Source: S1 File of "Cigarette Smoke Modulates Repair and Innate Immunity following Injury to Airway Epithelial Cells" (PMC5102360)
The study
The authors grow primary human bronchial epithelial cells, from lung tissue of surgical patients, at the air-liquid interface until they form a differentiated, pseudostratified layer with ciliated, secretory and basal cells. They injure these layers, expose them to air or whole cigarette smoke, and study repair and innate immune responses.

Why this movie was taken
It is the live-imaging example of the mechanical wound model. The layer was scraped with a soft-tipped Pasteur pipette to make a roughly circular wound about 3 mm across; the pale, sharply outlined area in the first frame matches this in size. Single-panel, greyscale phase-contrast microscopy, with no fluorescent marker. The printed clock runs from 0 to about 74.5 h, or about 30 min per movie frame; the methods state images every 15 min up to 48 h. Scale bar 1 mm. The caption gives no treatment; it is probably a culture without smoke, but this is unsure. The dark specks are not identified.

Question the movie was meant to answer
What happens to the wounded area and the surrounding cell layer over time after a scrape wound?

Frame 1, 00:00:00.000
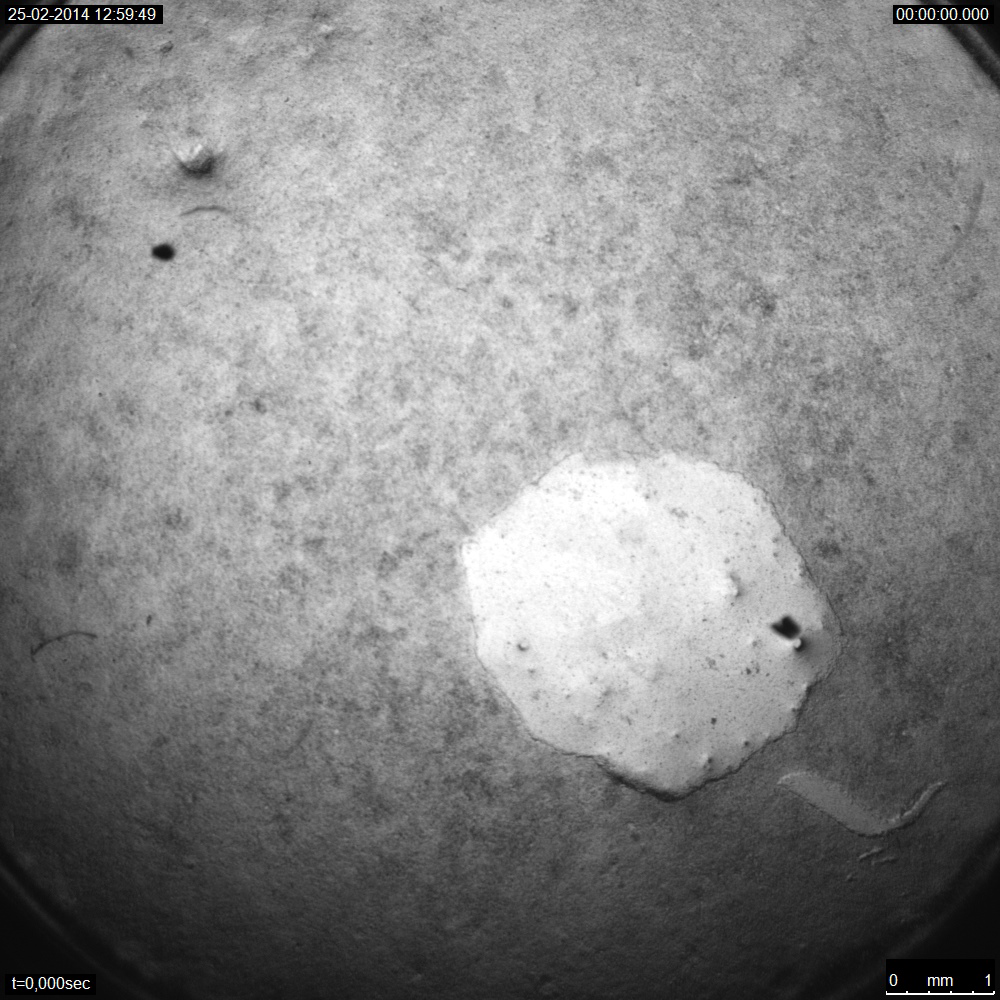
This is a human airway lining rebuilt in culture: a pseudostratified sheet on an insert membrane, in which basal cells anchor the layer and act as progenitors, while secretory and ciliated cells reach the surface to make and move mucus. Tight junctions normally seal the sheet into a barrier against inhaled particles and microbes. Scraping breaks that barrier and gives the cells at the rim a free edge. In other airway wound models, edge cells, including basal cells, flatten and crawl inward as a connected sheet, helped by EGF-receptor signalling, and proliferation behind them later restores cell number. The experiment asks whether and how fast this layer can do the same.

At time zero the epithelium is freshly injured and repair is not yet visible. The wound, about 3.5 mm across, transmits much more light than the thick, mottled layer around it, so most cells there have been removed, although scattered remnants may persist. Its margin is abrupt and ragged, with no thin advancing fringe, and a dark stretch of the lower rim is probably sheet that was lifted or folded by the scrape. A narrow, curved pale strip just outside the wound may be a second, shallower scratch. The remaining epithelium looks continuous, leaving a large reservoir of cells for repair; individual cell types cannot be resolved.

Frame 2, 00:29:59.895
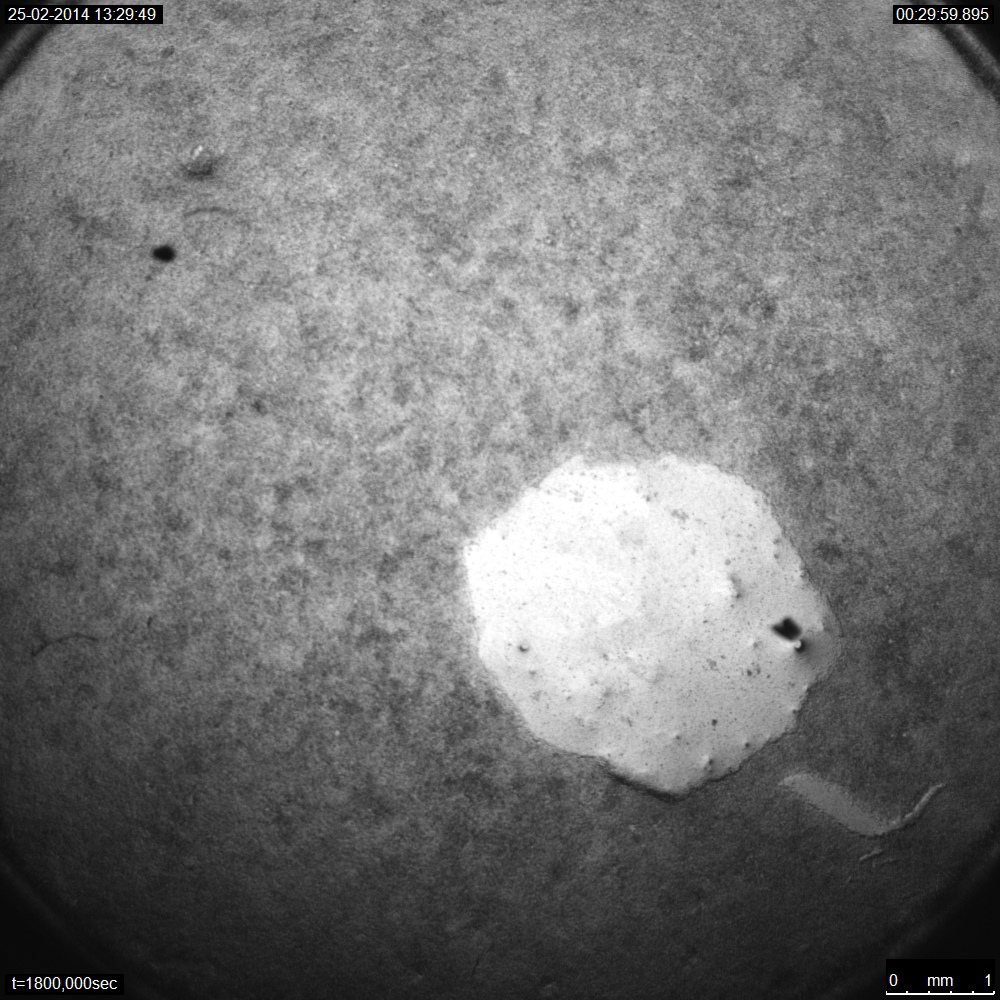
The epithelium is still in the lag before measurable closure. After 30 minutes the wound keeps almost the same outline and size. The rim may sit a few tens of micrometres further in at places, but that is close to the small drift and focus change between frames, so I would not call it migration yet. The thin dark line along much of the margin has softened, perhaps because loosened edge cells are settling back onto the membrane, though focus could do the same. The dark lower lip and the shallow scratch persist.

In other airway epithelia, damaged cells release ATP within minutes, calcium waves spread through their neighbours, and EGF-receptor signalling starts to rebuild actin and adhesions at the edge. Such preparation is probably under way here but is invisible without markers. The surrounding sheet remains continuous, with no sign of wider detachment; its darker, grainier look may reflect lighting, focus or surface fluid rather than a cellular response.

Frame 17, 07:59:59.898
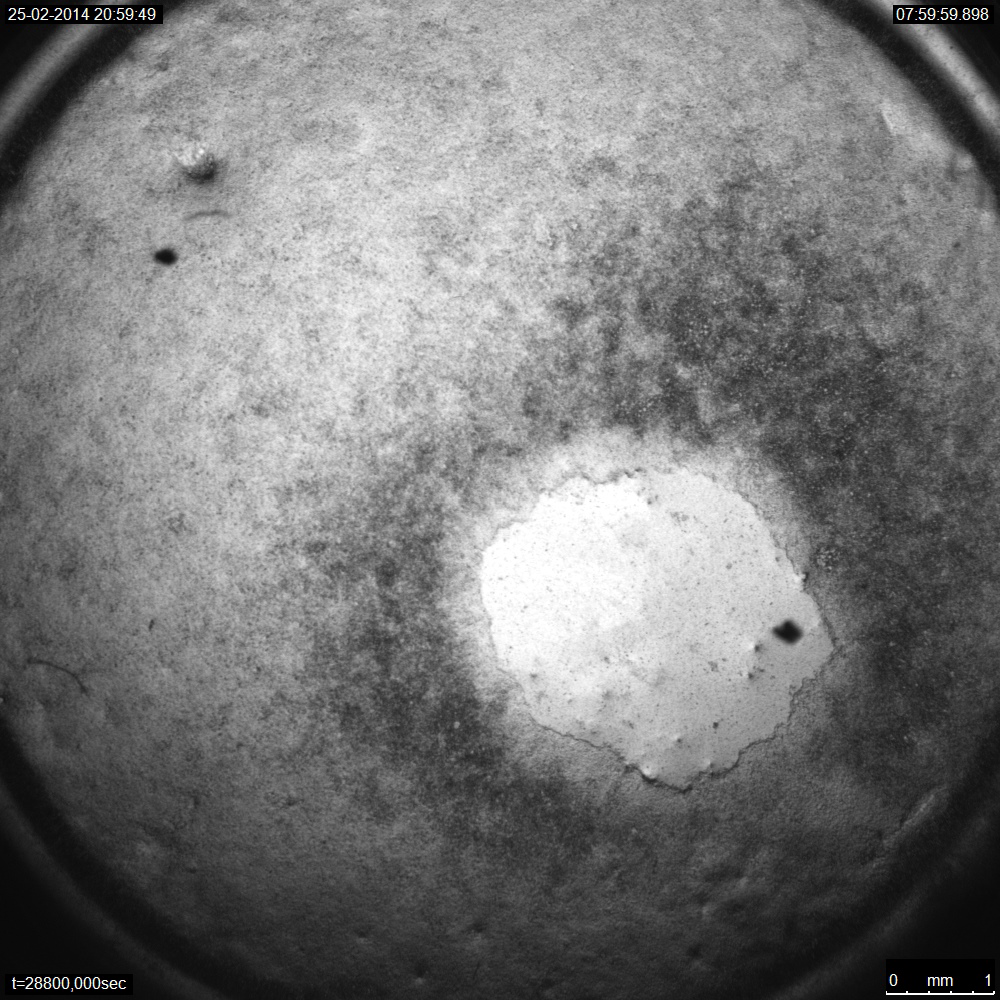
The epithelium has left its lag and begun to close the wound as a connected sheet. Most of the rim starts inward within about 1-3 h, and by 8 h the left, upper and lower-left margins sit about 0.15-0.2 mm inside their starting positions, roughly 20 µm/h on average. The right corner gains about 0.1 mm and the lower-right edge only about 0.05 mm. Open area falls by about 13%. The front stays continuous behind a thin, scalloped line, and no cells visibly scatter ahead of it, so repair is collective but uneven. The folded lower lip has largely flattened.

A paler band, hinted at by 2 h, has widened behind the front and reaches back past the original margin. Tissue up to a few tenths of a millimetre behind the front also shifts inward, so existing cells are probably flattening and spreading over new ground before division need contribute. Farther back, a broad belt has darkened, perhaps as cells pack or change height, although surface fluid could also alter its contrast.

The side scratch, about 0.3 mm wide, is filled by grainy sheet spreading mainly from its wound-facing edge and is covered by about 6 h. That directional filling favours migration over regrowth from cells left in its floor.

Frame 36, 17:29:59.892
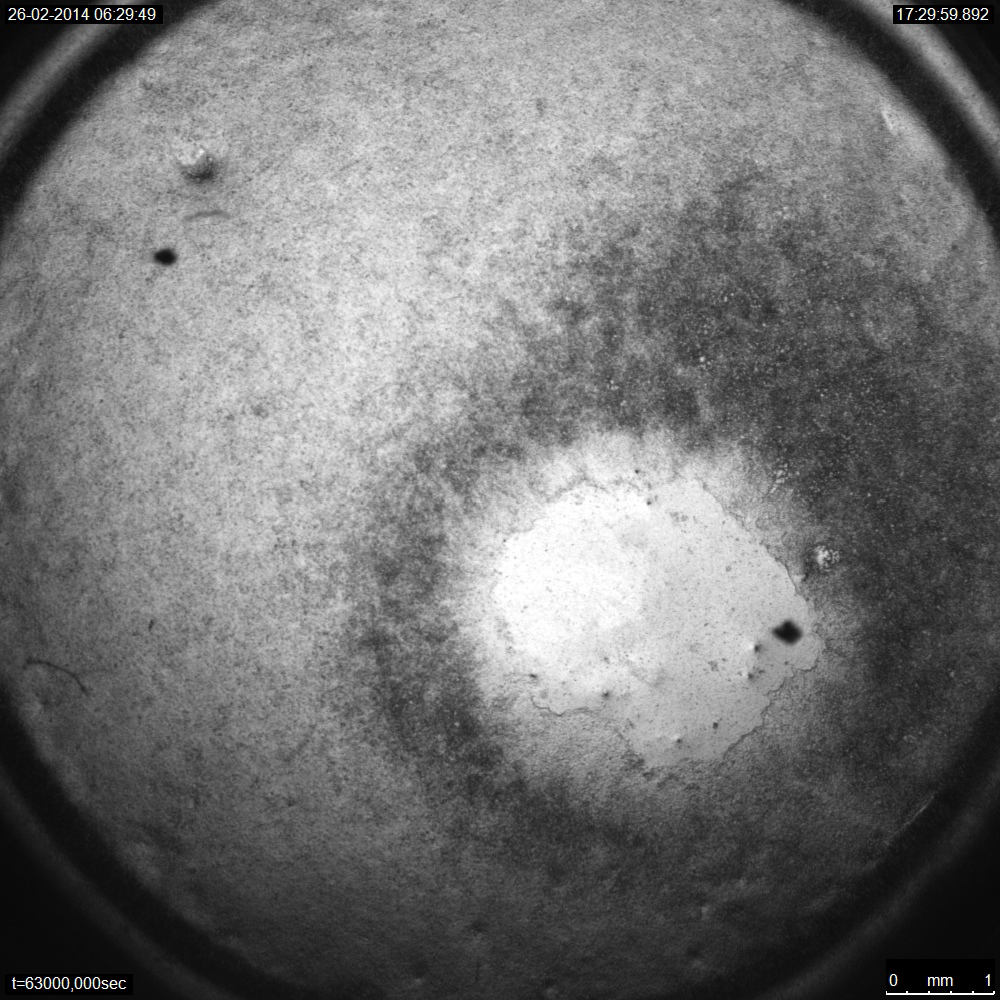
The epithelium keeps closing the wound as one sheet, and the pace differs along the rim. The lower-left front gains about 0.3 mm in 9.5 h (over 30 µm/h), while the left, upper-right and right-corner fronts gain roughly 0.15 mm. One short stretch between the upper-right edge and the right corner hardly moves and becomes a notch. It lies about 0.3 mm in front of a patch that was already dark at time zero and now turns into a cluster of bright, rounded bodies, so local scrape damage or dying cells may be holding it back. Open area has shrunk by roughly a fifth, steadily rather than in bursts.

The pale band behind the front widens and acquires fine streaks pointing into the wound, as expected if cells flatten and elongate along their direction of travel. Behind the fast lower-left front, tissue moves inward by about 0.1 mm close to the edge, half that at 0.5 mm and almost nothing beyond 1 mm. The sheet therefore stretches rather than sliding as a whole, fed by many rows of cells. Actin-driven protrusion, with cells pulling on neighbours through their junctions, is the probable engine. Division may contribute by now but cannot be seen.

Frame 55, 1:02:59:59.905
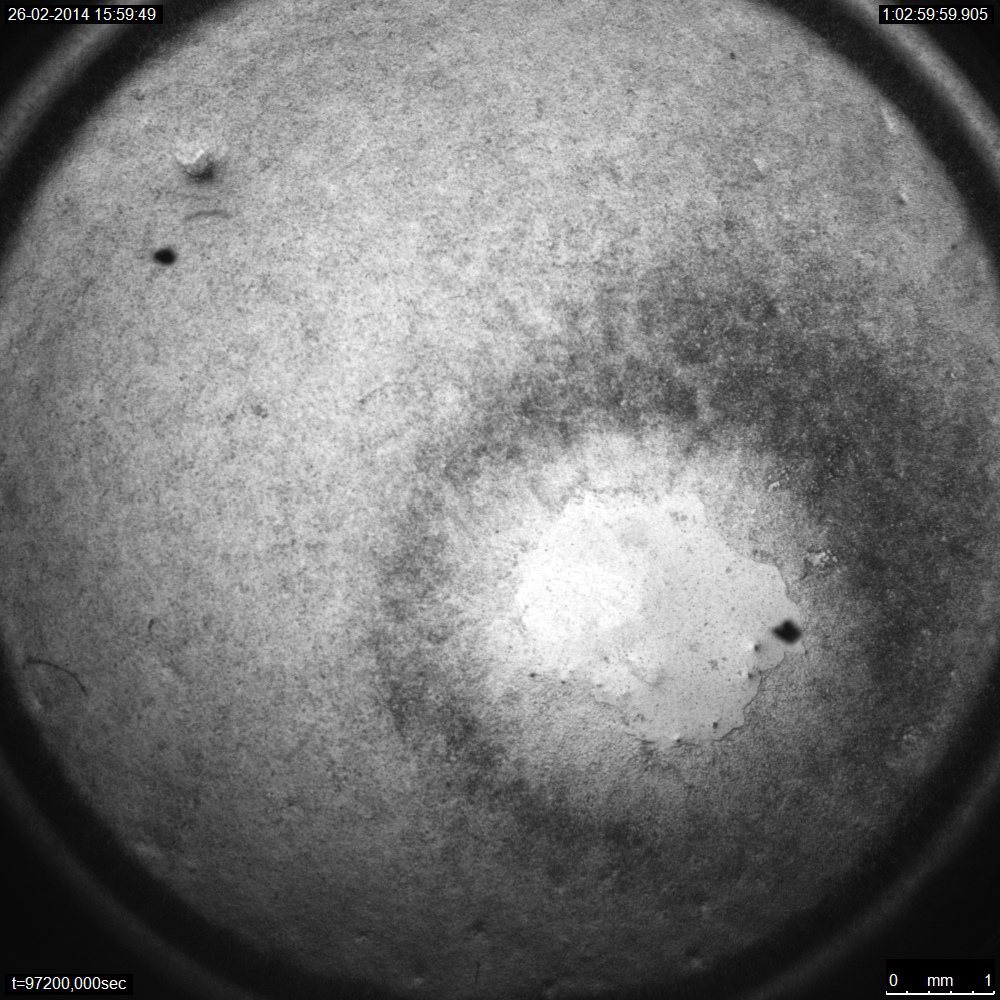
The epithelium is advancing around nearly its whole rim. The left, lower and upper-right fronts gain about 0.15-0.2 mm in 9.5 h (close to 20 µm/h), the right side about half that, and open area shrinks steadily by about a fifth. The stalled notch is rounded by its upper neighbour at about 22 h and persists as a dark crease, so the sheet gets past a slow spot by moving around it rather than waiting for it.

The front stays continuous but forms rounded lobes on the right, where some cell groups probably pull ahead while junctions hold the sheet together. Small specks in the wound keep their positions as the lower-left front reaches them, so the cells appear to move past them without sweeping them along.

The dark belt recedes from its outer side. Patches in its outer part stay nearly fixed, while tissue within about 1 mm of the front creeps inward, fastest near the edge. The belt's fading therefore looks like a local change in cell height, packing or surface fluid, separate from the inward movement. Division remains unresolved.

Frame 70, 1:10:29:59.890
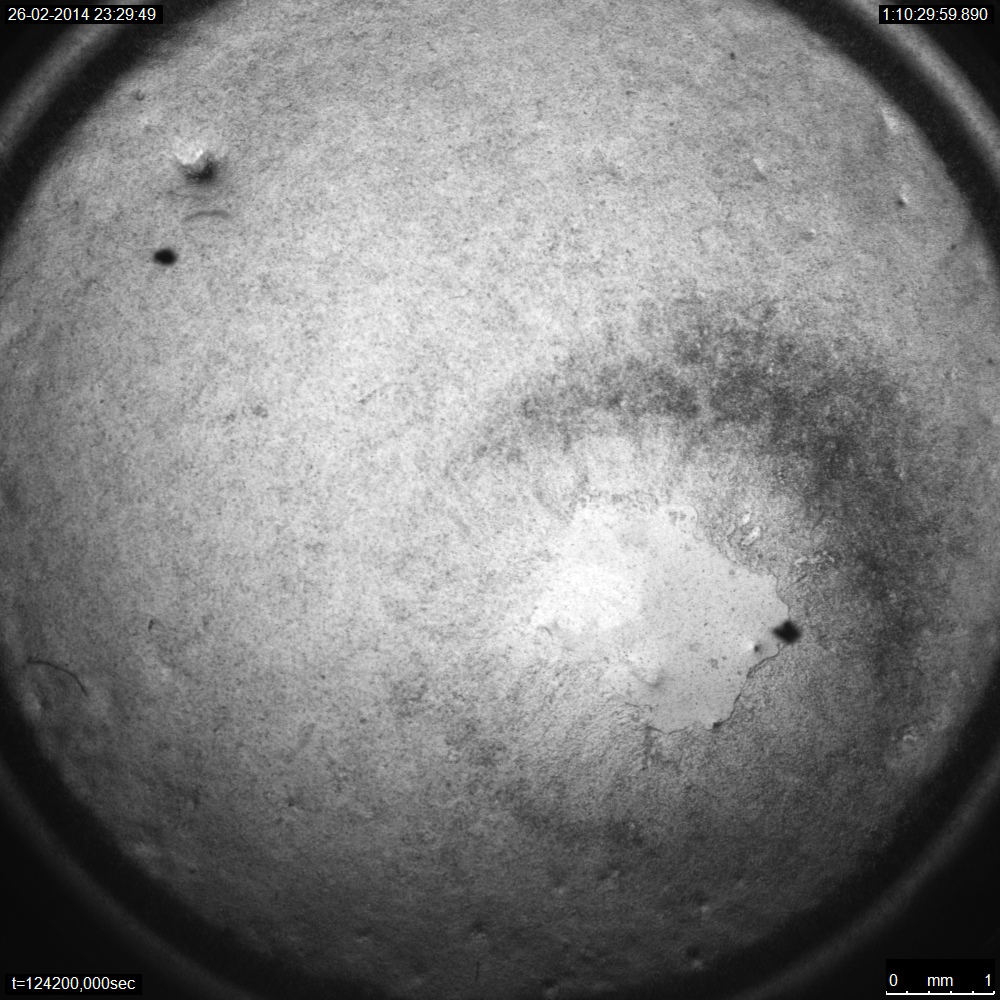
The epithelium keeps closing the wound as a continuous sheet, at a similar or slightly faster pace. Over 7.5 h most of the rim advances roughly 0.1-0.2 mm, and open area falls by about a quarter; averaged over the shortening rim, this is near 20 µm/h, against about 15 µm/h before. Some of the lobes along the right side have merged into a straighter front, as expected if junctions and edge tension pull lagging cells along.

Behind the left and lower fronts, fine radial streaks now reach farther back. Tissue there creeps inward over a zone about 1 mm deep, so cells many rows from the edge are probably elongating and helping to feed the advance. The dark belt has largely faded there but persists above and to the right, where its outer patches stay in place. This again favours a local change in cell height or surface fluid over inward streaming of that tissue.

Small refractile ridges have appeared just behind the upper-right front, from about 29 h onward. They may be buckled sheet, shed cells or mucus; phase contrast cannot distinguish these.

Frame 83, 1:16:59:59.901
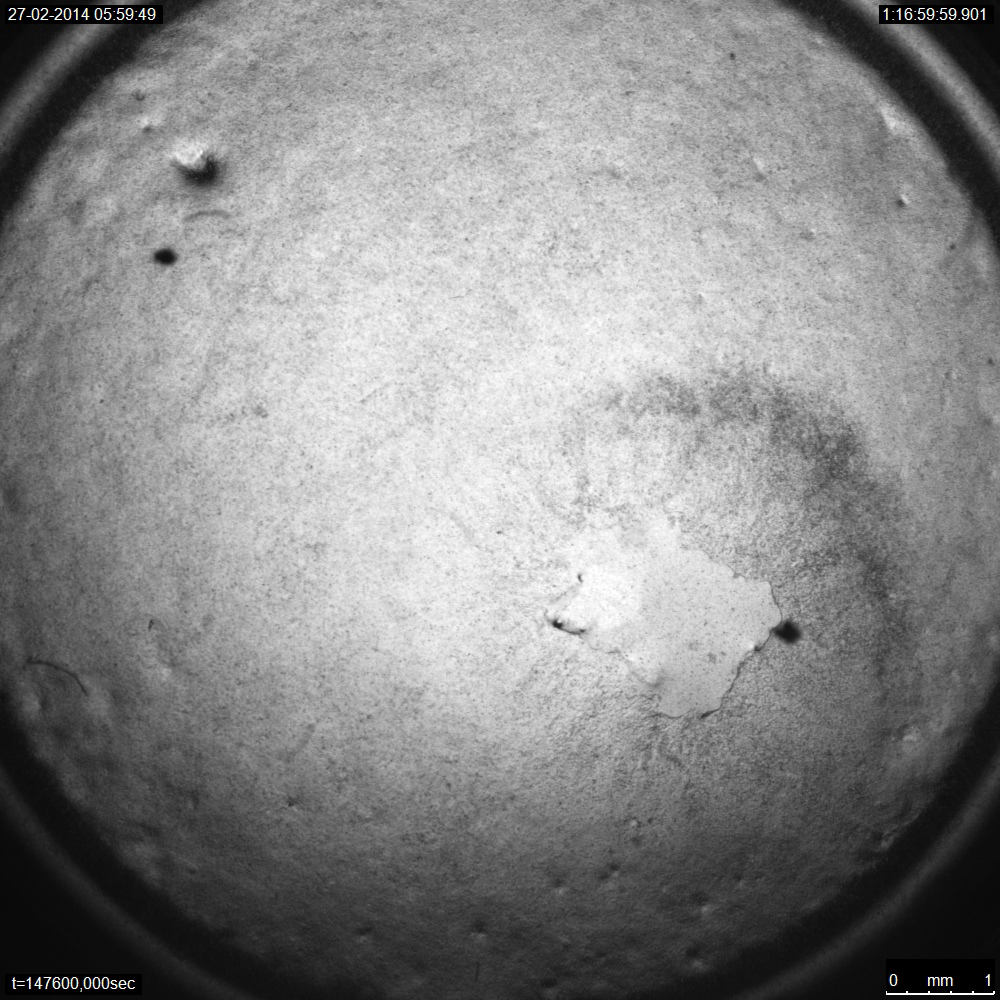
The epithelium continues to close the wound as one sheet without slowing, removing about 30% of the open area in 6.5 h. The left, upper and lower fronts gain about 0.1-0.2 mm (roughly 15-30 µm/h), while the right corner gains less than 0.1 mm. That corner has passed the large dark spot, which stays put, so the cells are covering ground without pushing this object ahead of them.

From about 36-37 h, a dark clump builds at the left tip and hardly moves while the margins above and below it advance. Edge cells may be folding or piling up there, or shed cells and mucus may be collecting; a local snag could then hold back the tip.

The ridges behind the upper-right front largely vanish by 35 h, within a single half-hour step, which suits loose material or a relaxing buckle better than a lasting fold. The dark belt keeps thinning in place, perhaps as cell height or surface fluid returns toward that of the surrounding layer.

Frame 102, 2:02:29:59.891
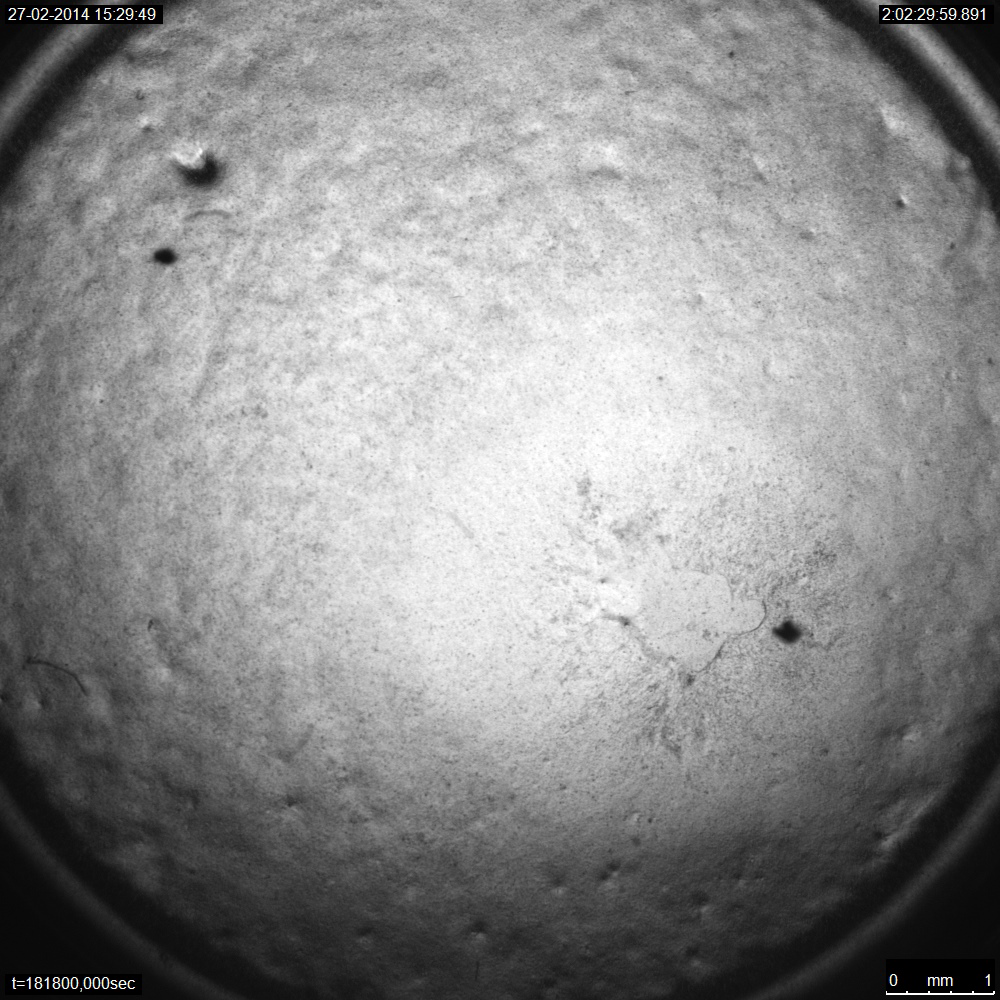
The epithelium is closing its last gap faster at the edge: open area falls by very roughly 60% in 9.5 h. The upper and lower fronts gain about 0.4 mm (roughly 40 µm/h), but the right corner only about 0.15 mm. As the perimeter shortens, inward movement from opposite sides probably converges on less ground, perhaps helped by tension along the edge; an actin purse-string is possible but unseen.

The clump at the left tip stays put until about 43 h, then spreads into a thick dark rim around a pocket that creeps inward. Between 48.5 and 49 h most of that rim disappears in one step and the pocket's end narrows to a thin seam. A snag or fold that suddenly let go would fit, more like zippering than steady crawling; a shift of trapped fluid could look similar.

Radial streaks still converge on the remaining hole, and tissue near it moves inward by 0.1-0.3 mm while tissue 1 mm behind barely moves, so the layer is stretched or puckered inward. The dark belt has largely gone, leaving patches near the right side. From about 42-45 h the surrounding surface becomes more undulating, perhaps from mucus, fluid or tissue relief.

